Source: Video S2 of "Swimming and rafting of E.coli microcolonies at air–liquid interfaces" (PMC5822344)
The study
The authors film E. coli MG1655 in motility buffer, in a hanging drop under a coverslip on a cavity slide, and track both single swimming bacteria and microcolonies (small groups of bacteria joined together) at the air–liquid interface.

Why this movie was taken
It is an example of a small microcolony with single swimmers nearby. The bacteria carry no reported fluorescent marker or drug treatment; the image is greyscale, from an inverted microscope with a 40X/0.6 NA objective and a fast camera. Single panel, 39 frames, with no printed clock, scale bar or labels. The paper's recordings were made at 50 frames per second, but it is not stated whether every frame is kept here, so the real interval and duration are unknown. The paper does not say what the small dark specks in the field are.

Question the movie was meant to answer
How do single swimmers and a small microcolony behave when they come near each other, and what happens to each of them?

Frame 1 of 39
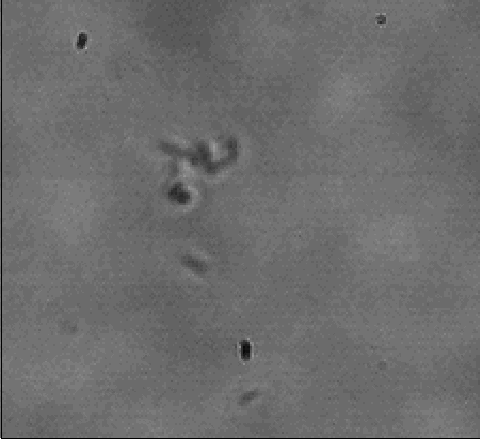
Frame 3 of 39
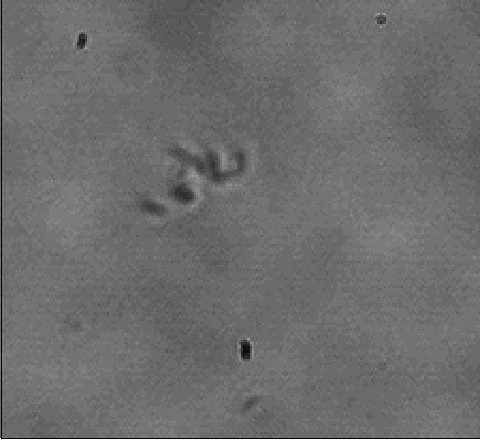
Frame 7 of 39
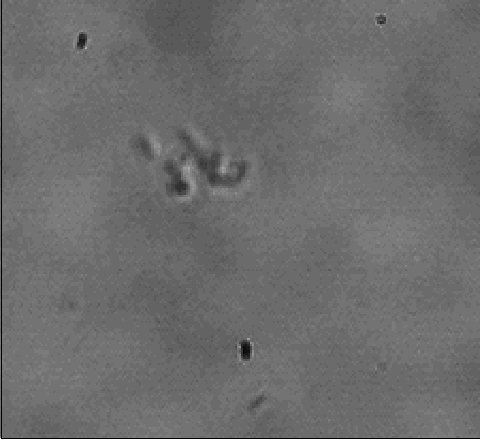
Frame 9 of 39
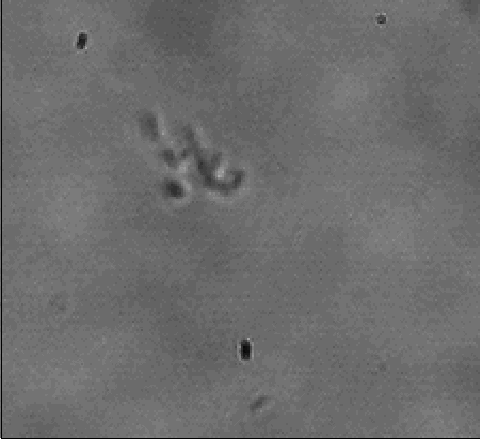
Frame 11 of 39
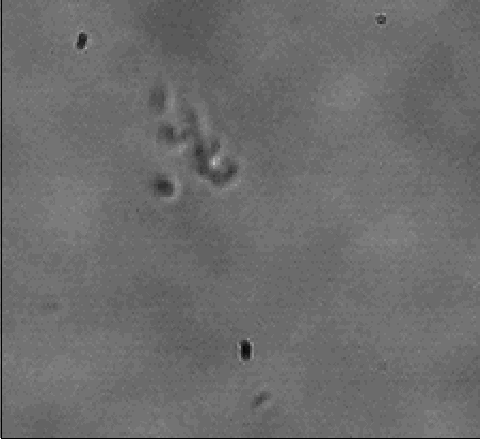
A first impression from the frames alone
The swimmer's body points outward from its path with the same sign for about twenty frames. The frames show the swimmer circling the turning colony clockwise while its long axis stays tilted away from the colony. By eye the tilt is roughly 40 to 55 degrees outward of the tangent at frames 4, 12, 16, 20 and 23. Its axis turns through about the same total angle as the colony, so it keeps nearly the same face toward it. Body wobble should change sign, and a free surface-circling cell should point close to its path. A cell pulling outward on a flexible leash would hold such an angle and add both tension and torque (inference). A smaller offset of the same sign, about 25 to 35 degrees, is already present at frames 1 to 3, before it came alongside. An obliquely set flagellar bundle is therefore a real alternative. The notes mention single offsets but not this constancy.

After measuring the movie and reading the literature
One trapped bacterium turns along with its colony
In the one case filmed, a bacterium caught at the edge of a small turning colony kept its body about 40 degrees outward of its own path for some four seconds, as expected if it is carried round with the colony, although a similar tilt was already there before contact.

This concerns one swimmer meeting one colony in one movie, with no second movie and no clean free swimmer as control. Flagella and links are invisible, so what holds the cell is untested.

A single E. coli approaches a small floating microcolony, slows, and rides around it clockwise for about four seconds. The first reader noticed that its body points outward of its path. That is right: the offset has the same sign in 23 of 23 frames, averaging 39 degrees (SD 12) in frames 4-23. Camera noise does not flip it. The size varies more than the sign, and neighbouring frames are correlated, leaving roughly ten independent samples.

The leash interpretation needs trimming. The body also keeps about 30 degrees (SD 8) to the colony radius, and body and bearing turn at 9.2 and 9.4 degrees per frame. A cell carried at a fixed angle on a turning raft must show a steady offset from its path. With the measured colony drift, that picture predicts path direction to within 7-10 degrees throughout frames 4-23, and fails by about 35 degrees in frames 1-3, before attachment. A constant built-in tilt does less well (SD 12), and fast changes in body angle do not steer the path (correlation 0.06). Constancy therefore follows from being carried; it does not by itself show a leash, tension or torque.

Several measurements go against simple rigid carriage. The swimmer moves faster than predicted (13.4 against 7.6-12.2 pixels per frame) and turns faster than the colony (5.6-8.0 degrees per frame). Its rear-to-colony direction swings through about 100 degrees, so no single fixed joint is present. The rear gap, steady near 2 micrometres in frames 4-15, then widens. The outward tilt is present before the hit (frames 1-2) and in two of two steps at the end, after escape, while steps between are erratic. An oblique bundle could contribute, though such tilt normally precesses. I hold loose co-rotation at about 0.5, oblique bundle 0.22, leash 0.2. Hydrodynamic capture should keep the nose parallel or inward (established knowledge), opposite to what is seen.

The source paper already reports the event: in Figure S1 the swimmer hits, is 'trapped starting to rotate with it' and escapes. Its model assumes oblique forces fixed in the raft frame. I read the whole text and viewed every figure and supplement page; the angle is not measured there, and ten searches found no such report. What remains new is the angle measured in one cell: a modest result on a reported event.

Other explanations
(1) Obliquely set flagellar bundle giving a built-in tilt, about 0.22 (may add to the first). For: offset -21 to -42 deg in frames 1-3 and -15 to -31 in 2 of 2 steps over frames 37-39; simulated mean tilts of 21 deg, or 42 deg in 'other' configurations, for an elongated Bacillus-like model. Against: a single constant offset leaves 12 deg SD in path direction, against 7-8 for co-rotation; path does not follow body fluctuations (r 0.06); tilt normally precesses as the body rolls, and the source describes weak wobble for E. coli. Only 2-3 pre-contact frames and an undersampled later stretch test it.
(2) Pulling outward on a flexible leash, adding tension and torque (the first reader's idea), about 0.2. For: sign fits thrust along the body plus an inward pull; near-steady 2 um gap in 12 frames; faster than rigid riding; swinging rear link. Against: no link seen; gap widens in frames 16-23. Tension and torque are untested; the angle alone cannot separate this from loose contact.
(3) Hydrodynamic or steric trapping by a convex body, about 0.05. Established expectation is a nose parallel or slightly inward; here it is 59 deg outward of the tangent. Flow around an irregular rotating raft was not modelled.
(4) Image artefact (halo, defocus, sampling), about 0.01. Sign survives noise and thresholds; aliasing between frames 0.2 s apart cannot be checked.

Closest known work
PMC5822344 (source, opened in full) is nearest: same cell, trapping and co-rotation reported; its model assumes oblique forces fixed in the raft frame. What is left as new is only the measured body-to-path and body-to-radius angle of this one cell.
PMC7940165 (opened, passages): simulated elongated peritrichous cells with bundles inclined to the body, mean wobble 21 deg (42 in 'other' configurations); free, precessing cells, no colony.
PMC6126814 (opened, passages): bundle pushes the body off axis, causing wobble, in Salmonella hook-length mutants; no colony.
PMC6855561 (opened, passages): flagellum-tethered Pseudomonas spinning on an antibody-coated surface; fixed anchor.
PMC5703839 (opened, passages): cells stuck in agar reorient by moving the filament; different setting.
10 searches found no report of a steady outward tilt beside a rotating microcolony. Papers on trapping by convex obstacles were not found in open text; that expectation is general knowledge.

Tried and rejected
A check printed nothing and was replaced by a check. Template angle failed at frame 15, so moments were used. Centroid registration gave 86 deg of colony rotation, possibly an underestimate because cells 2 and 3 move; core-centred registration depends on lag. Fixed joint to one neighbour: rejected, link angle ranges over about 100 deg. Rear gap as proof of a tether: rejected, since the pole is assumed 13 px from the centre and the gap widens. Free-swimmer controls: lower cell hardly travels, lower-left visitor too defocused, departing cell undersampled in frames 25-34.

